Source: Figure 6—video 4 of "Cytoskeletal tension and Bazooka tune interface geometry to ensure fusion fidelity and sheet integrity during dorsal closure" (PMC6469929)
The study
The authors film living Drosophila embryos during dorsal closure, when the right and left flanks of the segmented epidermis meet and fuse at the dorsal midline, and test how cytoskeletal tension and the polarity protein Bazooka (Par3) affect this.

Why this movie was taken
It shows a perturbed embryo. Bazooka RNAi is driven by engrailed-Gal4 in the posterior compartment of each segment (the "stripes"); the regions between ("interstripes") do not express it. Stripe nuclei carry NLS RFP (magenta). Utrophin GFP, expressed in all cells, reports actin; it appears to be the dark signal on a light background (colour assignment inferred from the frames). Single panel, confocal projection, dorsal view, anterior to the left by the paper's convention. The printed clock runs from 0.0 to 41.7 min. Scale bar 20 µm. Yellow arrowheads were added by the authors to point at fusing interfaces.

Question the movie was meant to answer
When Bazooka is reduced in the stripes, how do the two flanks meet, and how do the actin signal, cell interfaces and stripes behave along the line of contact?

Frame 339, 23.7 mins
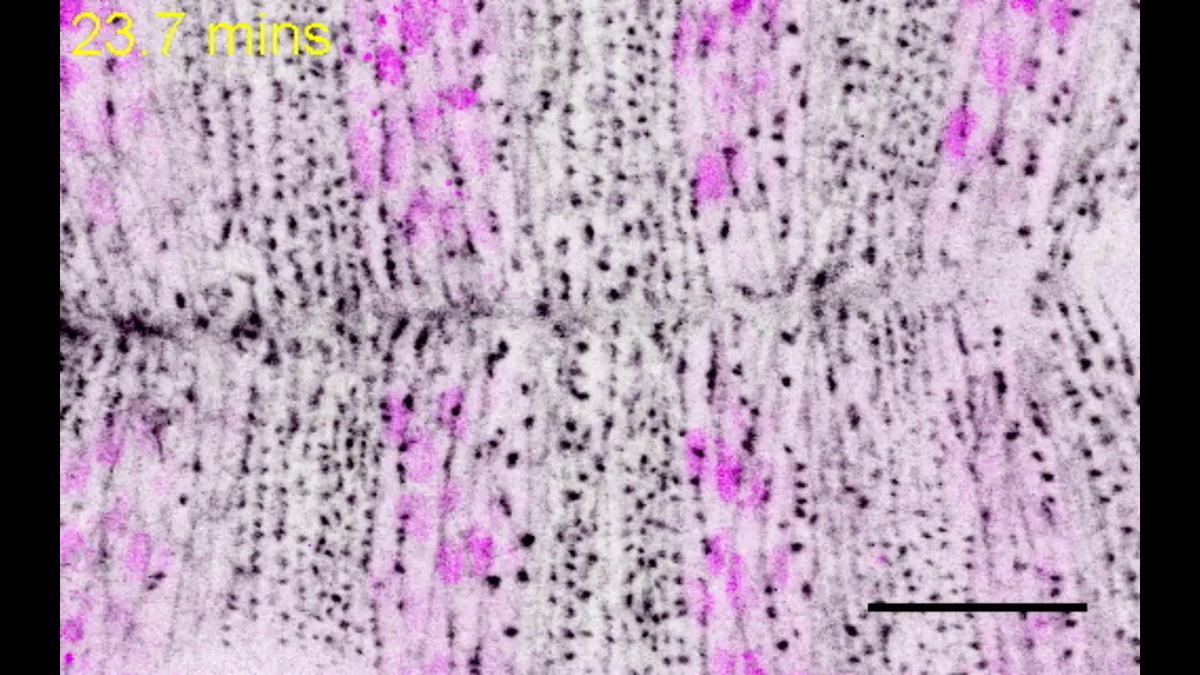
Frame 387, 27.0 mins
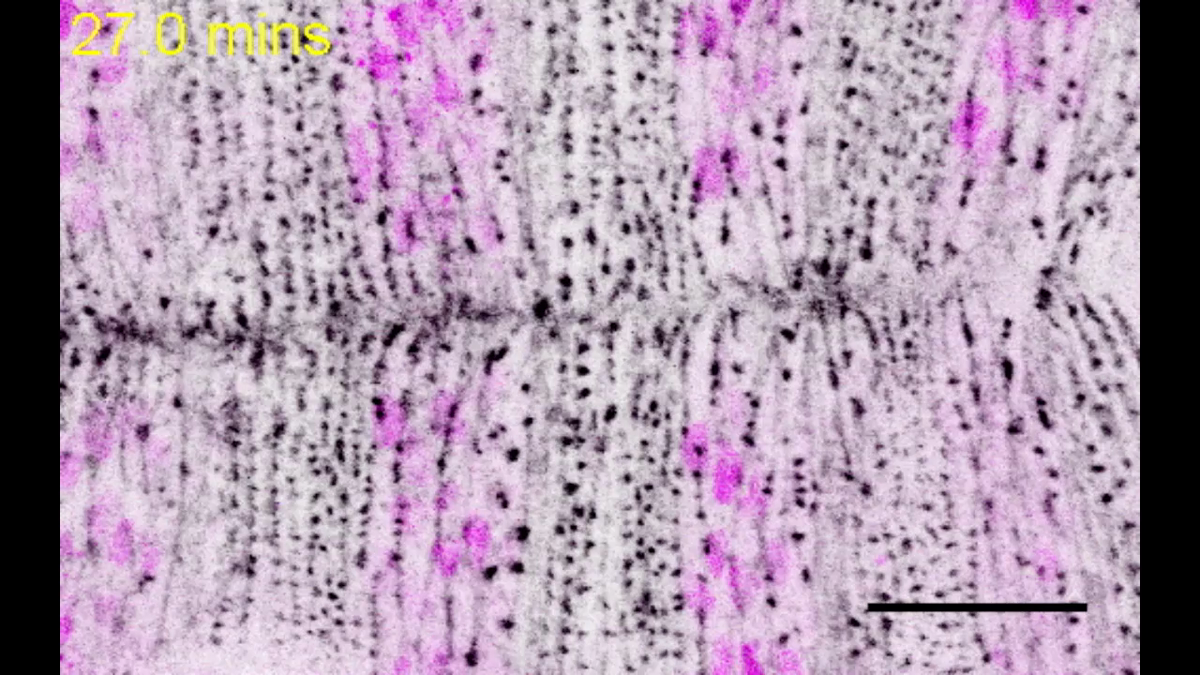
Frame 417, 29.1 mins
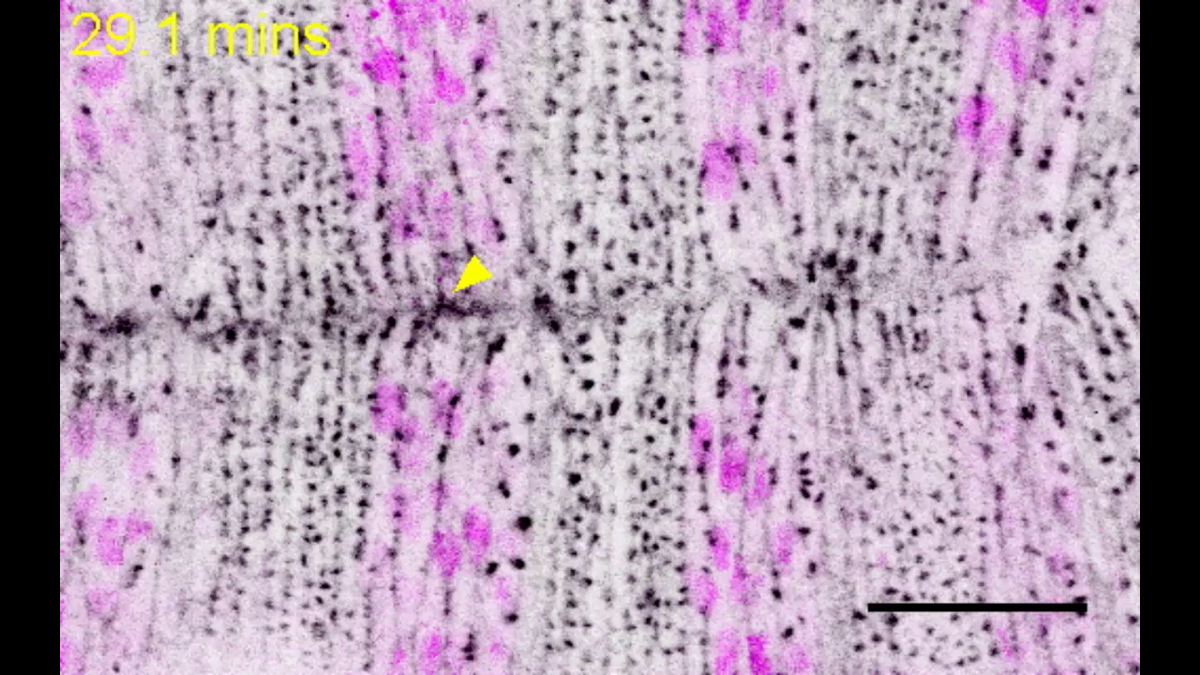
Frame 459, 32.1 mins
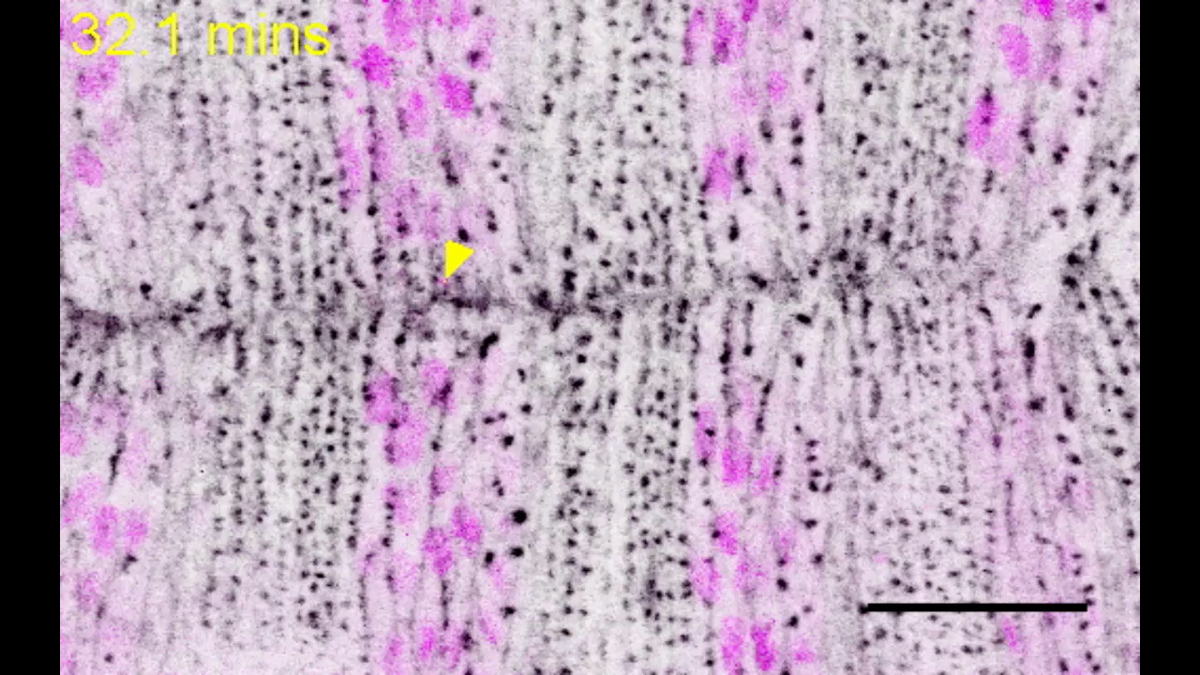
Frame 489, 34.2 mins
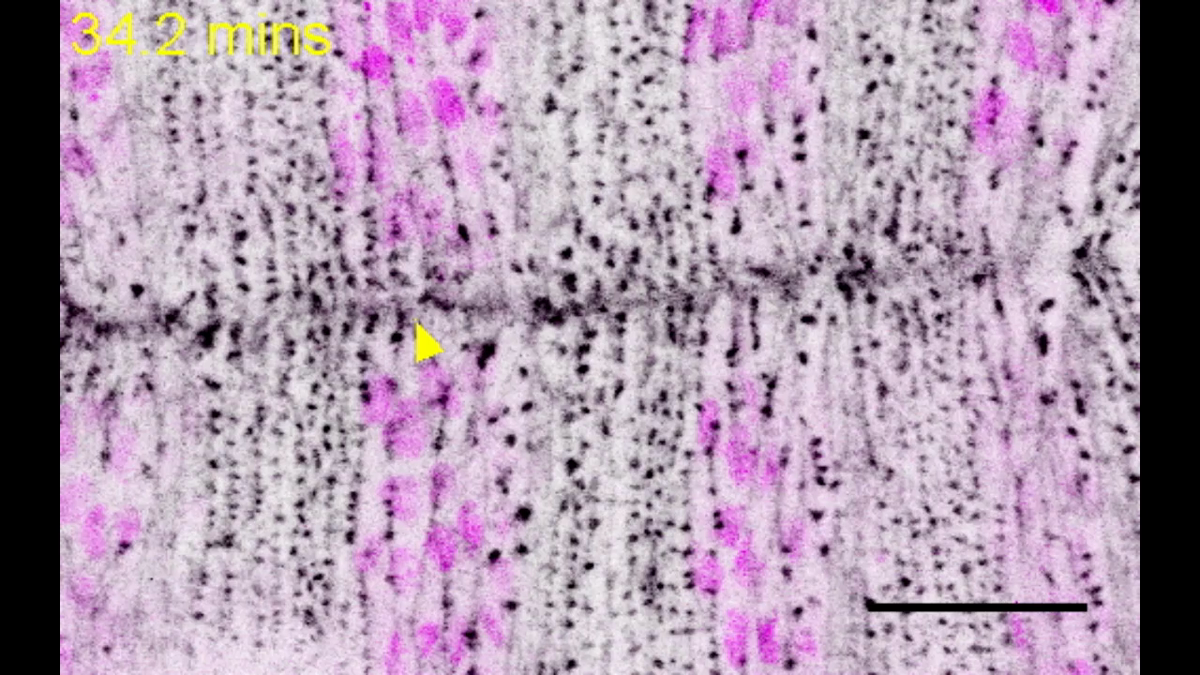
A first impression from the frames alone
Long-lived actin foci lie at successive segment boundaries. Seen: a dense bead forms on the seam at the rear border of the second stripe by about 24.6 min and persists. The large cluster sits at the rear border of the third stripe. Earlier, the authors' arrowheads marked sites near the rear border of the first stripe, where compact clumps remained. Inference: seam actin may be organised by stripe borders more than by whole stripe versus interstripe. This would explain why the delay in clearance did not follow Bazooka status cell by cell. A contact between depleted and normal cells could concentrate actin, as could the segment boundary itself.

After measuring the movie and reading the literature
Actin clumps near some segment borders, controls included
After the two sides of a fly embryo's back meet, dense actin clumps lay just behind 5 of 10 segment borders in three embryos, two of them with normal Bazooka, but about 3 of 10 would be expected by chance, so a link to the borders is not established.

The first reader saw compact actin clumps on the fused midline at rear borders of engrailed stripes, and proposed that stripe borders, or contact between Bazooka-depleted and normal cells, organise seam actin.

The result against this comes first. Across three embryos, 5 of 10 rear borders have a seam peak above 1.5 SD within 70 px behind them; chance gives about 3 (p 0.10-0.17). At 2 SD the excess holds early (4 of 10, p 0.010 and 0.037) and is lost late (2 of 10, p 0.44), when 3 of 10 front borders score. Mean peak height gives p 0.024-0.083 with one choice of edge and window, and no enrichment with a symmetric window. These choices were made after the fact. Alignment to rear borders is therefore suggestive, not established.

The best single clump is real. Behind stripe 2, a bead is the strongest peak on the seam through frames 339-480. It outranks all flank beads only at frames 356-386, then loosens, and one to five flank beads exceed it from frame 408. The stripe 3 site is a broad patch, and stripe 1 is too faint to assign. The stated onset is unsafe: the view jumps at frames 299-300, seam signal drops and recovers, and a dark bar already marked this border beforehand. Front borders of stripes 2 and 3 later carry peaks as strong as those at the rear, which the reader named as a refutation.

Bazooka depletion is not required. Both control embryos in Figure 6-video 3 have such foci, behind 3 of 7 rear borders, including the most intense one measured. In control B, dark dorsoventral lines meet the seam at two of them. Control A's focus began beside the seam in one flank, so some foci may be ordinary flank beads carried to the midline.

What is seen is the foci and their positions. Cause and cell identity are untested. One inference is that the groove-cell row behind each stripe ends here: Gettings and colleagues, the nearest paper opened, describe that row as Enabled-rich, with its dorsal-most cell becoming the mixer cell. Chance placement of large actin beads is nearly as likely.

The source paper reports persistent actin in Bazooka RNAi stripes, but the passages read do not describe these foci. Figure 6C prints the control bead unmarked and Figure 7C a focus at a constricted stripe. Figure 5 and its supplement show Bazooka RNAi without actin.

Verdict: real but ordinary-looking foci, present in controls, with an unproven link to segment borders. A test needs many segments, blind borders, cell outlines and a groove-cell marker.

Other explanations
1) Ordinary epidermal beads or seam remnants that fall near borders by chance, about 40%. For: 5 of 10 against 3 expected; flank beads match or exceed bead 2 from frame 408; control A's focus sits in the upper flank beside the seam before joining it. Against: the same five borders score in all three phases, though phases within one embryo are not independent; control A's is the largest blob in view.
2) Folding, constriction or misalignment of fusing stripes piles actin up, about 8%. For: lines converge on the stripe 3 cluster; Figure 7C has a focus at a constricted stripe. Against: bead 2 lies behind a wide stripe.
3) Contact between Bazooka-depleted and normal cells concentrates actin, about 5%. For: main 2 of 3 rear borders against controls 3 of 7, too few to compare. Against: 2 of 2 control embryos have foci without RNAi, so contact is not required.
4) Focus or projection effects, about 2% for existence, important for timing: jump at frame 299-300; foci then move with tissue for many minutes.

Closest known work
PMC2882433 (Gettings 2010, passages opened) is nearest: mixer cells at the dorsal-anterior corner of each anterior compartment, within the Enabled-rich groove row at each segment border; mirror cells at the parasegment border do not become mixers. Left as new: only the unproven idea that compact actin stays on the seam there after fusion.
PMC6469929 (source, passages and figures opened): persistent seam actin in Bazooka RNAi; border foci printed but not described.
PMC5344535 (Rousset 2017, passages opened): some leading-edge genes peak at segment boundaries; concerns expression, not post-fusion actin.
PMC7665897 (Steppke, search opening only, not opened): leading-edge F-actin and Enabled accumulations; no border alignment in what was read.

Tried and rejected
First automatic seam trace wandered onto flanks; replaced by one constrained to hand-set guides, which still wanders where the seam is faint (far right, x~560-700). First script failed on a missing module. Whole stripe versus interstripe does not explain late seam actin: stripe 2 is 123 against 88 in the next interstripe at frames 339-386, 119 against 119 at 481-530, 116 against 140 at 531-600. Symmetric window, steepest edges and the 1.5 SD count gave no significant rear enrichment. Per embryo, the wide-window middle-phase rear test gave p 0.05, 0.12, 0.75.

